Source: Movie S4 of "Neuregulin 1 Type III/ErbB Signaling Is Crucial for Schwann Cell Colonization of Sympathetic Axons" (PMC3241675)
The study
The authors culture superior cervical ganglia from mouse embryos on collagen gels in serum-free medium with nerve growth factor (NGF), given to support axon growth into the gel. They use time-lapse imaging and drugs to test what ErbB receptor signalling does in the Schwann cells that come from the ganglion.

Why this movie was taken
It is the inhibitor-treated partner of an NGF-only control (Movie S3). The explant is from an E16.5 embryo and received NGF plus an ErbB receptor inhibitor (EGFR/ErbB2/ErbB4) from day in vitro 0. Imaging began at day in vitro 2 and is stated to last 2 days, at one frame per 10 min. It is a single greyscale panel, apparently transmitted light; no fluorescent marker is stated for this movie, so cell types are not colour-coded. No clock is printed. Scale bar 100 µm. The position of the ganglion is not labelled.

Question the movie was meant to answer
With the ErbB inhibitor present from the start of culture, what do axons and any cells associated with them do in this field over time?

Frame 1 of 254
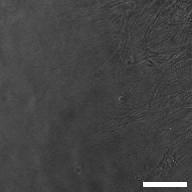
This is a sympathetic ganglion explant growing into collagen, in which neurons and their glia normally advance together. NGF acts through TrkA on the neurons, keeping them alive and driving their axons out. In peripheral nerves generally, those axons present neuregulin-1, which Schwann cell precursors read through ErbB2/ErbB3; the signal supports their survival, division and migration, so glia usually follow axons as chains of spindle-shaped cells. Here the inhibitor has blocked ErbB kinases since plating, while NGF-TrkA signalling should be spared. The test is therefore whether axons still extend, and whether any cells can travel along them.

At day 2 the neurons have already sent axons into the gel despite the inhibitor: fine, wavy, partly bundled fibres fill one side of the field and thin out toward gel with little visible growth. The ganglion probably lies beyond the fibre-dense side, with the outgrowth front facing the empty gel. No obvious train of spindle-shaped cells lines the fibres. A small, thicker dark body sits on one bundle, and a few isolated round bodies about 10–15 µm across lie near or ahead of the front; these could be cells, dying cells or debris. Without a marker, and at this contrast, sparse or flattened Schwann cells could be missed.

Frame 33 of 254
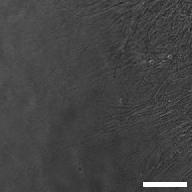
The neurons keep extending axons without ErbB signalling: over about 5 h, visible fibres near the top and middle of the field reach roughly 50 µm farther into the gel, and the field behind them becomes denser with aligned fascicles. This fits NGF-TrkA driving growth independently of glial support, with later axons probably joining earlier ones.

A cell at the edge of the outgrowth rounds up within the first hour, then travels backwards, probably toward the ganglion, covering about 75 µm in roughly 2 h before slowing and shrinking. It passes the thicker body on the bundle, which stays put, changes shape and becomes bright and compact. Both look more like stressed or dying cells than Schwann cells spreading along axons; ErbB-deprived glia are plausible candidates, but so are other ganglion-derived cells. At 30–40 µm/h the retreat is far faster than the slow backward creep of the surrounding fibres, which is under 1 µm/h. Amoeboid crawling, or recoil of a single bundle, therefore explains it better than the gel being drawn in.

The isolated bodies ahead of the front shift by no more than about 5 µm, so nothing yet marks them as motile cells. No migrating glial chain is visible.

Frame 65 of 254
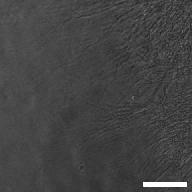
The neurons keep building and extending the axon network without ErbB signalling. Over about 5 h the uppermost bundle becomes bolder and its visible tip reaches roughly 20–30 µm farther. Fine fibres now show in formerly empty gel, and the central fascicles lengthen modestly. Later axons probably thicken these bundles by tracking pioneers, though a small focus change could sharpen them too.

The two compact bodies among the fibres never spread or elongate. One looks rounder at first, shifts about 15–20 µm back, then becomes irregular, and both are hard to find by the end. This fits dying cells breaking down, but burial or loss of focus is as likely, and their identity remains unknown.

The isolated body near the central fascicles now moves about 28 µm back toward the fibre-dense side, mostly within 2–3 h. The outlying body creeps the same way, but only about 5 µm. Stage drift should carry both equally, so the nearer one is probably being pulled by fibres or is a crawling cell, while the slow creep of the outlying one suggests that the outgrowth is drawing the gel in. No glial chain follows the axons.

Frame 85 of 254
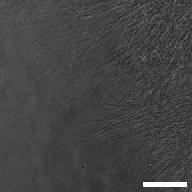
The axons now seem to be reorganising more than advancing. Over about 3 h, fibres between the uppermost bundle and the dense zone sharpen into long, straighter fascicles, while the bold ends of the uppermost and central bundles gain no ground and the central one appears to draw back about 15–20 µm. Axons adhering to each other and pulling on the gel could produce this, though faint fibres still reach beyond the central bundle, so its thin tips may simply be out of focus. A faint, straight fibre lying steeply across the front of the central fascicles also gains contrast along most of its length. ErbB blockade need not be the cause of any of this.

The small body near the central fascicles moves another 40 µm or so toward the dense side, mostly in the first 100 min, then stalls and fades. The outlying body creeps only about 3 µm the same way, so the large movement is local, again fitting either traction or a crawling, failing cell. A similar speck appears late beside the lower outgrowth.

Within the dense zone, several granular, rounded profiles become clearer. One is a compact ring where the retreating body was last seen, so that body was probably hidden for a while instead of gone. The others could be cells, axonal swellings or debris, but none is seen leading a spindle-shaped glial chain along the axons.

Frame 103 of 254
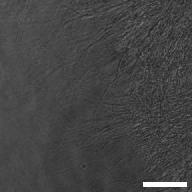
The axons are advancing again, chiefly in the middle of the field. Over about 3 h the central fascicles show fine fibres roughly 30–40 µm beyond their former visible ends, or about 10 µm/h, consistent with growth cones still driven by NGF-TrkA signalling without ErbB activity. The bold part of the uppermost bundle holds its place, while a fine curved fibre beyond it reaches about 10 µm farther. The fascicle beneath grows bolder, with its tip barely moving, probably as followers join it; a separate stretch of fibre, in line with it but beyond a gap, becomes visible well ahead in the gel. The steep fibre crossing the gap above the central fascicles grows bolder along a course it already occupied, so this is thickening or sharper focus, not lengthening.

The granular, rounded profiles in the dense zone shift, blur and lose definition without elongating or moving out along the fibres. Breakdown or burial under new axons could explain this. The speck beside the lower outgrowth is gone within 30 min, its fate unknown, while the outlying body moves only about 3 µm, again toward the dense side. Still no glial chain is recognisable, though flattened cells inside the mesh could escape detection.

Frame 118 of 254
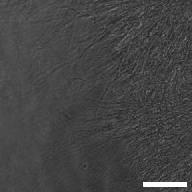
The axon sheet is now filling in from the sides as well as advancing. Over about 2.5 h, fibres occupy much of the clear wedge between the upper fascicles and the central zone, and the lower margin of the dense network moves roughly 30 µm into the gel. The fascicle beneath the uppermost bundle, which had been thickening with a nearly static tip, now shows an outer stretch reaching about 20 µm farther, still joined to the rest only across a faint gap. The steep fascicle below it keeps its length and grows bolder. Followers probably spread into the gaps between pioneer bundles, so NGF-driven growth continues under ErbB blockade. The uppermost bundle gains little and looks more bent, possibly from slack or changing tension.

A rounded profile about 10 µm across becomes visible midway through, within the dense zone, and remains roughly in place without elongating. It could be a cell, a swelling or debris. The outlying body also stays nearly put, though its new halo suggests a slight focus change that may exaggerate some fibre gains. No spindle-shaped cells are recognisable along the lengthening fascicles.

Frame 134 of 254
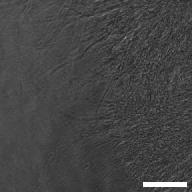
The neurons are consolidating their axon bundles more than sending the longest ones farther. The outer 25–30 µm of the steep fascicle becomes bold within the first 50 min, but the fibre had lain faintly along that course for hours. Followers thickening it, or a focus change, explain this better than a burst of growth, which would need an unusually high speed followed by a complete stop. The fascicle beneath the uppermost bundle becomes bolder and more continuous near its base, while its faint outer end fades from view over about 20 µm, through retraction or loss of focus. The uppermost bundle straightens, consistent with axons pulling taut after the bend I noted earlier. Real advance continues at the lower margin of the dense network, which fills in by about 20–25 µm.

Faint curved and straight strands become visible in the gel ahead of the upper fascicles, some lying across the direction of outgrowth. They could be stray axons or collagen strained by the pulling network.

The rounded profile in the dense zone loses definition without elongating. The outlying body moves about 3 µm toward the dense side and turns less distinct, while another faint round body becomes visible ahead of the lower outgrowth; a focus shift could explain both changes of contrast. No spindle-shaped cells are recognisable along the new axons.

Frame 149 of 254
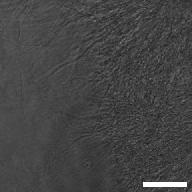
The axons under ErbB blockade are turning separate fascicles into a more continuous sheet while the front still creeps forward. The fascicle beneath the uppermost bundle now runs unbroken where it had a gap, clearly so after about 100 min, which fits followers adhering to its pioneers. Its outer end also shows about 20 µm farther out than at the start of this interval, but this only regains ground where it was visible about 4 h ago, so returning focus or regrowth after a short retraction is as likely as new advance.

The steep fascicle bends outward early, then loses its distinct outline as fibres running across its path fill the notch beside it. It was probably overgrown or pulled aside, though partial retraction is possible. Lower down, one fascicle becomes bold at the front and the network margin gains about 20–25 µm, so NGF-driven outgrowth remains broad. A straight strand lying across the direction of outgrowth becomes distinct in the gel ahead of the upper fascicles; it sharpens in place and may be an old axon or strained collagen.

Ahead of the lower outgrowth, the nearer round body stays put and the farther one fades, neither spreading nor crawling. No spindle-shaped cells are recognisable along the exposed fascicles, where they should be easiest to see.

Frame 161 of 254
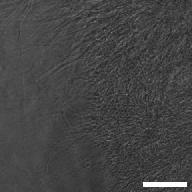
The axons are widening and thickening the outgrowth more than pushing its longest tips forward. Over 2 h the long fascicle beneath the uppermost bundle gains a second, parallel strand along its outer part while its visible end holds still. That fits followers running beside the pioneers, or a loosely joined bundle partly separating. The dense network keeps filling in behind, its margin moving only about 15–20 µm into the gel in the middle of the field and at the bottom, or 8–9 µm/h. Fine fibres of the uppermost group also reach about 10–15 µm farther.

The lower fascicle that had become bold loses its sharp outline early, then a fan of finer fibres occupies its place. Fibres spreading around it or a focus change would explain this better than degeneration, since the surrounding outgrowth advances.

Within the lower dense zone, vaguely rounded profiles come and go without elongating, so they cannot be called cells. The nearer round body ahead of the front stays put, and no spindle-shaped cells are recognisable along the exposed fascicles.

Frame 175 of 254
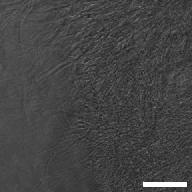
The bulk of the axons is now catching up with the pioneers. Over about 2.3 h the margin of the dense network moves roughly 25 µm into the gel in the middle of the field and 35–40 µm at the bottom, while the long fascicle beneath the uppermost bundle keeps its double strand and gains no visible length. That is about 11–16 µm/h, faster than in the last interval, and it absorbs most of the notch where the steep fascicle used to stand out. The fibres inside the mesh shift outward too, but only by about 1–2 µm/h, so most of the margin's advance must come from growing tips and not from the whole sheet sliding forward. Many follower growth cones advancing together, still supported by NGF-TrkA, probably explain this better than a few new leaders.

The nearer round body ahead of the lower outgrowth does not move out to meet the margin; it is reached by it, then is lost among fibres. It does not elongate or join an axon, which supports an inert body or a non-migrating cell being overgrown.

No spindle-shaped cells are recognisable along the exposed fascicles. The axon sheet can therefore expand without a visible glial escort, though its dense interior could hide flattened cells.

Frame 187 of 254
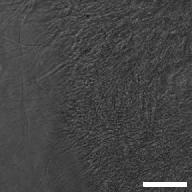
The followers keep closing on the pioneers along a broad front. Over 2 h the margin of the dense axon network moves roughly 25 µm into the gel in the middle of the field, and about 15–20 µm at the bottom. That is around 8–12 µm/h, so growth has not failed without ErbB signalling. The long fascicle holds its visible end, and its two strands look less separate, probably because they are adhering or because focus has changed. Nearer the upper fascicles, fibres become bolder over ground they had already reached, which suggests thickening more than tip advance.

Faint lines in the gel ahead sharpen in place, running partly across the direction of outgrowth. They could be stray axons or gel strained by the pulling network, so I do not count them as new growth.

Deep in the dense zone, several elongated ridges running across the axons become distinct; they could be folds, bundled fibres or flattened cells. A granular patch just behind the margin persists without elongating or moving outward; it could be crossing fibres or a cell. No spindle-shaped cells are recognisable on the exposed fascicle.

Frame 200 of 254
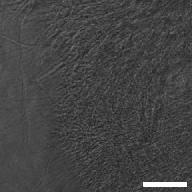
The followers are still advancing broadly on the pioneers, a little more slowly in the middle of the field and a little faster at the bottom. Over about 2.2 h, the dense network's margin moves roughly 15 µm into the gel in its middle and 20–25 µm in its lower part, or about 7–10 µm/h. The long fascicle holds its visible end while the mesh closes around its base, so less of it stands clear. Its leading growth cones have either paused or lie out of focus, while later axons keep using the ground behind them. Continued NGF-TrkA support without ErbB signalling explains this better than failing growth.

One of the faint lines ahead now reads as a continuous, gently curved strand from the gel to the upper network. It was already faintly present, so it is not new growth; it could be a stray axon or strained collagen.

The granular patch behind the margin fades in place, fitting rearranging fibres or a buried cell, not a migrating one. No spindle-shaped cells are recognisable on the exposed fascicle.

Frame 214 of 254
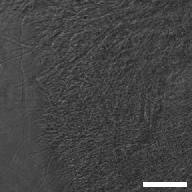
The followers have now caught up with the longest fascicle. Over about 2.3 h the margin of the dense network moves roughly 30 µm or slightly more into the gel, both in its middle and in its lower part, while the fascicle's visible end stays put and the mesh closes along nearly its whole length. The near-static end suggests paused leading growth cones, or leaders out of focus, while the later axons keep advancing at about 13–14 µm/h. The slowing in the middle of the field therefore did not continue, and NGF-driven growth persists without ErbB activity.

A second faint strand, about 80 µm long, becomes clear ahead of the upper network. It gains contrast gradually along its whole length over about 2 h, without a travelling tip. That fits an existing fibre coming into focus or collagen being drawn taut better than an extending axon.

Deep in the dense zone, the elongated ridges running across the axons stay in place; they could be folds, fibres or flattened cells. No spindle-shaped cells are recognisable moving out at the front.

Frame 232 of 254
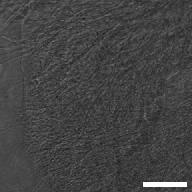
The followers have now overtaken the pioneers. Over 3 h the margin of the dense axon network moves roughly 40 µm into the gel in its middle, fairly steadily, and about 35–50 µm toward the bottom, where faint fibres already lay ahead and simply became denser. The long fascicle's end still holds its place, but the margin below it passes it by about 40 µm and its outline dissolves into the mesh. At about 12–16 µm/h, NGF-driven growth shows no decline after prolonged ErbB blockade. The upper network also fills in around the strands ahead of it, probably as later axons join them.

Deep in the dense zone, the elongated ridges fade to one short, compact bright feature, and a straight line about 25–30 µm long sharpens nearer the fibre-dense side. Retracting cells, shifting folds or focus could explain both; the line alone cannot be called a Schwann cell. No glial chain is recognisable at the front.

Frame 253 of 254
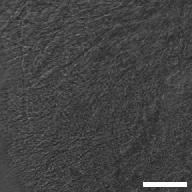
The neurons are still extending axons broadly at the end of the recording, about 42 h after imaging began. Over 3.5 h the network margin moves roughly 40 µm into the gel in the middle and 45–55 µm at the bottom, or 11–15 µm/h. The middle margin gains only about 5–10 µm in the first hour or so, then advances faster; compression may exaggerate that step. A fine fibre briefly leads by about 30 µm before others fill in around it, fitting pioneers and followers. The axons also close the gap below the upper network, crossing the faint strand there, which stays put and so may be collagen or an old axon.

Deep in the dense zone, the compact bright feature fades in place and the short straight line blurs without travelling. No spindle-shaped glial chain is recognisable. Sustained axon growth therefore does not visibly require ErbB activity or a glial escort here. Whether Schwann cells died, failed to migrate or are hidden cannot be decided without a marker.

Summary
Sympathetic neurons extend axons into collagen under NGF-TrkA drive, while ErbB kinases, which Schwann cell precursors generally use to read axonal neuregulin, are blocked. At 0 h (day 2 in culture) sparse, wavy fibres already lie in the gel. Over the first 17 h pioneers lengthen and gather into separate fascicles. Several fibres that seem to appear suddenly were already faintly present, so their steps are thickening or focus, not bursts of growth. Small compact bodies near the front shift back toward the fibre-dense side, or fade, without spreading along axons.

From about 17 to 25 h more fibres fill the gaps, probably followers, and one long fascicle becomes continuous. Its outer end stands at about the same place from roughly 20 h on, apart from a temporary fade, while the dense margin behind it advances, catching up by about 35 h and passing it by about 38 h. In the middle of the field the margin moves nearly 200 µm between about 25 and 42 h, or roughly 11 µm/h, with no lasting slowdown. By 42 h an axon mesh covers almost the whole field. No spindle-shaped glial chain is recognisable at any stage.

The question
With the ErbB inhibitor present from plating, axons keep growing into a dense network, and no cells are recognisably migrating with them. The movie answers the axon half clearly: frames 1, 103, 149, 200 and 253 show progressive outgrowth to the end of the recording. It answers the glial half weakly. The exposed fascicle in frames 149 and 200 carries no visible spindle-shaped cells, but the unlabelled NGF-only partner movie does not show single glia unambiguously at this resolution either, although its fibres form coarser, more parallel bundles with thick elongated profiles. The few compact bodies have no known identity. In the same kind of ganglion assay, blocking Schwann cell proliferation from plating also leaves axons growing with hardly any cells along them (PMC3445819), so failure to expand, death near the ganglion, or failure to migrate could each give this picture. A glial marker is needed to choose.

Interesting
1. Pioneers stall while followers advance. The long fascicle's outer end barely moves from about 20 to 35 h, then the margin overtakes it. Its growth cones may have paused, or left the focal plane. The static end is well supported; the cause is not. Sparse membrane labelling with z-stacks would separate these.

2. Two kinds of backward movement occur. The outlying body creeps toward the dense side at a steady 0.8–0.9 µm/h, about 23 µm in 27 h, and fibres near the upper front drift the same way for the first 17 h or so; the partner movie shows almost no such drift. Axons probably pull the gel inward. Other bodies move much faster, one at 30–40 µm/h, which suggests crawling, failing cells or recoiling bundles. After about 25 h fibres in the mesh instead shift outward at 1–2 µm/h. Confidence in the movements is good, in their cause moderate. Gel-embedded beads, Sox10-reporter glia and a caspase dye would test this.

3. The axons form a criss-crossing mesh instead of coarse parallel bundles. Fibres in the NGF-only partner are much better aligned throughout, and in the lower dense zone here alignment falls further between about 17 and 25 h. Schwann cells are needed for fasciculation of regenerating zebrafish nerves (PMC4214607), so missing glia could contribute. The difference already exists when imaging starts and rests on one field each, so position relative to the ganglion could also explain it. Confidence is low to moderate. Measuring bundle width in matched controls, then adding back Schwann cells carrying inhibitor-resistant ErbB receptors, would test it.

